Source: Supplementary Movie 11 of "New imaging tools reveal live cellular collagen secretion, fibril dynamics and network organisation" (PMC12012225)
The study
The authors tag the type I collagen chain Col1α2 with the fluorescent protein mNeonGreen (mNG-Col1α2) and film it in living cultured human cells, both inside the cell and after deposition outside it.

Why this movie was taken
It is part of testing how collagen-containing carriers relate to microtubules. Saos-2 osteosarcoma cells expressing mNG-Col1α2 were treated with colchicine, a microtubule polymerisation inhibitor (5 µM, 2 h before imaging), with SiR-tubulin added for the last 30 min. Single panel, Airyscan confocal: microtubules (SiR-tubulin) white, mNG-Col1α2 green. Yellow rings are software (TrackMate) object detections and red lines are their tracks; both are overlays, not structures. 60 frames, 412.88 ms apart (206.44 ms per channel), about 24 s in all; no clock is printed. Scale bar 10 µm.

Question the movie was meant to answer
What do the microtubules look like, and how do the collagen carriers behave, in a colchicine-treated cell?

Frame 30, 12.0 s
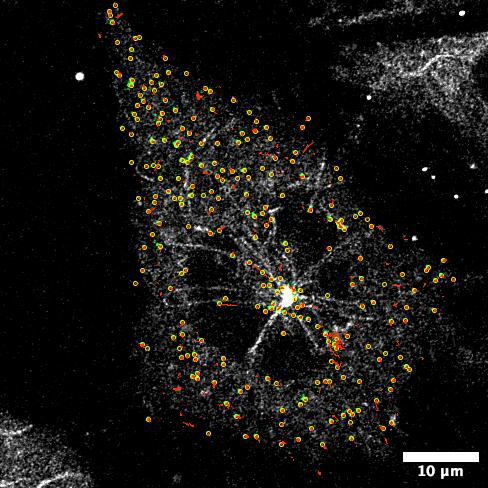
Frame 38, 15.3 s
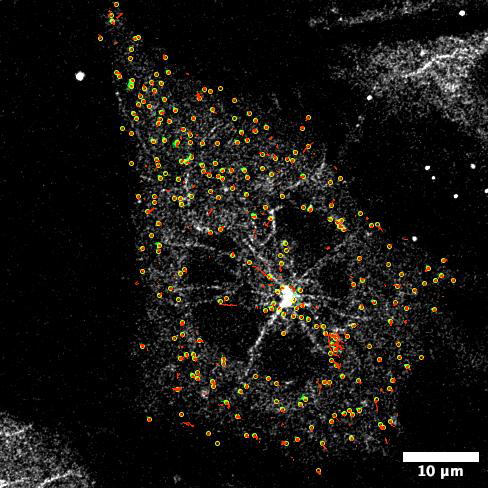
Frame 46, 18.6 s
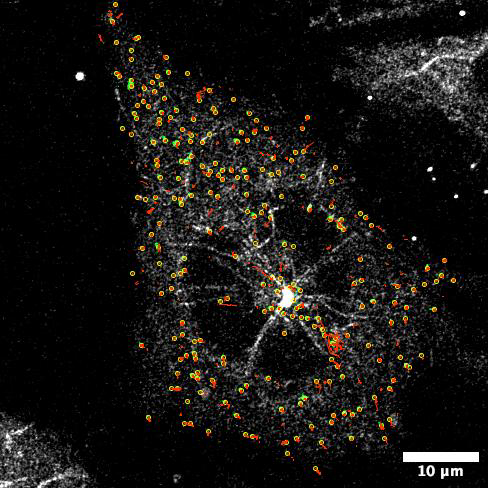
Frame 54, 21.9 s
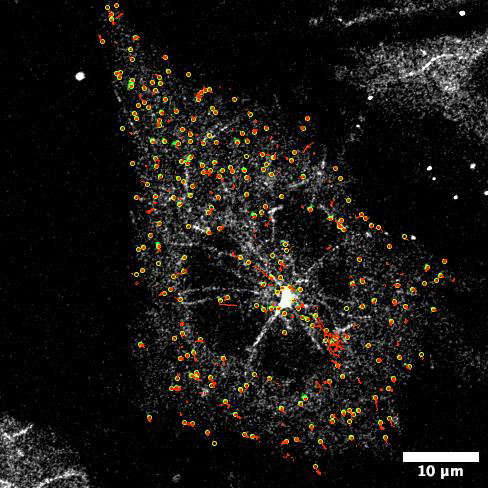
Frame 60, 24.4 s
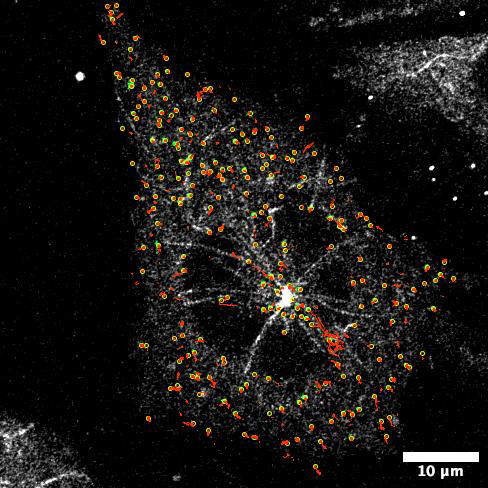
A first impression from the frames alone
A drug-surviving microtubule hairpin collapses: its outer turn moves inward while the limb near the centrosome buckles. Seen: the turn is present until about 12-13 s, then lies further inward and is gone by 18.6 s. The lower limb bows between the stalled object and the centrosome, and its outer end becomes a short bright tip about 2 µm inside the old turn. Established: motors can bend microtubules against pinned points. Inference: the filament is under active compressive force although the network is depleted. Simple elastic recoil after a break at the turn should straighten the limb, so the buckle argues for pushing or sliding. A break followed by dynein-driven sliding, or the turn leaving focus, remains possible. Most other arms stay still, which makes whole-cell drift unlikely.

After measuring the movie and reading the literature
Stalled collagen carrier, then its microtubule slides inward
In one colchicine-treated bone-cancer cell, a collagen-carrying vesicle crept outward along a surviving hairpin-shaped microtubule and stopped, and 0-2 seconds later that microtubule began sliding the other way, drawing in its hairpin bend and crumpling beside the centrosome; whether the stopped vesicle's own motor did this is untested.

What is missing comes first. This is one event in one cell (1 of 1 hairpin), with no motor inhibition, polarity label, z-stack or raw data, and no other movie can test it: colchicine-treated HT1080 cells show no filaments and untreated networks are too dense. The movement is seen; its cause is not.

The cell has lost most of its microtubules, but a sparse aster survives. One member is a hairpin: two limbs leave the centrosome and join in a tight turn about 16 µm away. The first reader said it collapses while the lower limb buckles. That is right, with one correction: the turn does not vanish, it travels.

For 11 s the hairpin is still. At frame 28.6 the turn starts inward at 0.21 µm/s and covers just over 2 µm, while the lower limb folds into an S between a collagen carrier and the centrosome. The outer hairpin loses about 4.7 µm and the folded stretch gains about 4.3 µm; total contour is 27.2 µm before and 26.8 µm at the end, dipping 7% between. A bright patch of tubulin that sat at the turn passes round it and runs along the lower limb at 0.40 µm/s, about twice the turn's speed, while the upper limb stays put. A second, dark mark gave a lower speed before it was lost. Together this is best read as a filament sliding through its own bend. Drift is small.

The carrier's history is suggestive. It moved outward along this limb at 0.23 µm/s, slowed, and stopped at frames 24-28. Then the filament moved the opposite way at a comparable speed and buckled just behind it. A motor whose cargo becomes held should do that, whatever the filament's polarity. Carrier and limb also shift sideways together, as if coupled.

Several measurements temper this. That sideways shift means the carrier is not rigidly held. It sits 2-5 px off the limb. The limb beyond it straightens by less than about 2 px, and the turn narrows only late, so it is not proof against passive release in the early phase. A second object lies at the hinge. An unseen motor on the nucleus, ER or another filament would fit equally well. I put motor sliding at about 80% and the carrier as source at about 40%.

The source paper says colchicine leaves no intact microtubules and stationary carriers; this movie partly contradicts that. Sliding into pinned buckles is known, mostly dynein-driven, and moving tracks carrying organelles have been reviewed. What may be new is the stall-then-slide order on one filament. Raw two-colour data, bleached marks, a plus-end label and kinesin-1 inhibition would decide.

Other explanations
1) Another motor nearby (nuclear envelope, ER, neighbouring filament; kinesin-1 sliding, or dynein if polarity is reversed), carrier passively stopped or coincident: ~40%. For: sliding and pinning are known; carrier is off the limb. Against: needs coincidence in place, time and direction.
2) Pushing from the outer end by actomyosin flow: ~7%. Against: upper limb stays put, buckle is at the far end, neighbours move little. The straightening test against it is weak.
3) Passive release of stored bending energy or slack: ~6%. Against: a buckle forms. The turn tightens only late, so for frames 29-45 the turn's shape does not exclude this.
4) Break or end loss: ~3%. Against: continuous turn, contour roughly conserved, mark passes round it.
5) Turn tilting out of focus: ~3%. Against: length reappears in the buckle and the mark translates. Some z-motion may explain the contour deficit.
6) Drift: ~1%, excluded by registration.

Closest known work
Nearest opened: PMC4790857 (passages). LLC-PK1 microtubules with bleached marks: segments slide toward transient pinning points and buckle; dynein-dependent; 87.5% by translation from the minus end. Same: tangential sliding feeding a buckle, marks on polymer. Differs: no cargo described at the force site, no hairpin; movement here is toward the centrosome, the minority direction there if the lower limb's minus end is at the centrosome (untested).
PMC13015778 (passages): review of cargo moving with moving microtubules, cites kinesin-1 sliding. Differs: cargo rides the track; here cargo stops and track moves.
Not openable: PMC2481308, Kulic et al. 2008 and PMC3038072, Jolly and Gelfand 2010, known only as citations. Kulic treats microtubule movement in organelle transport and may already hold this idea.
Left as new: the order of events on one filament, carrier stall then reverse sliding of a hairpin.

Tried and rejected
Drift and spliced frames rejected. First ring tracker jumped or lost the carrier; replaced by windowed centroid. First contour traces cut across limbs (frames 6-10, 56-60); redone. Limb curvature fits were noisy and gave no clear change; sagitta retest only sub-pixel. My earlier claim that the turn tightens throughout is withdrawn: at matched distance it narrows only after about frame 45. Dark mark lost after ~frame 37. Arc-profile correlation ambiguous late. Possible second moving arm right of the centrosome hidden by overlay, not counted. First reader's 'turn gone' and 'outer tip' readings rejected.

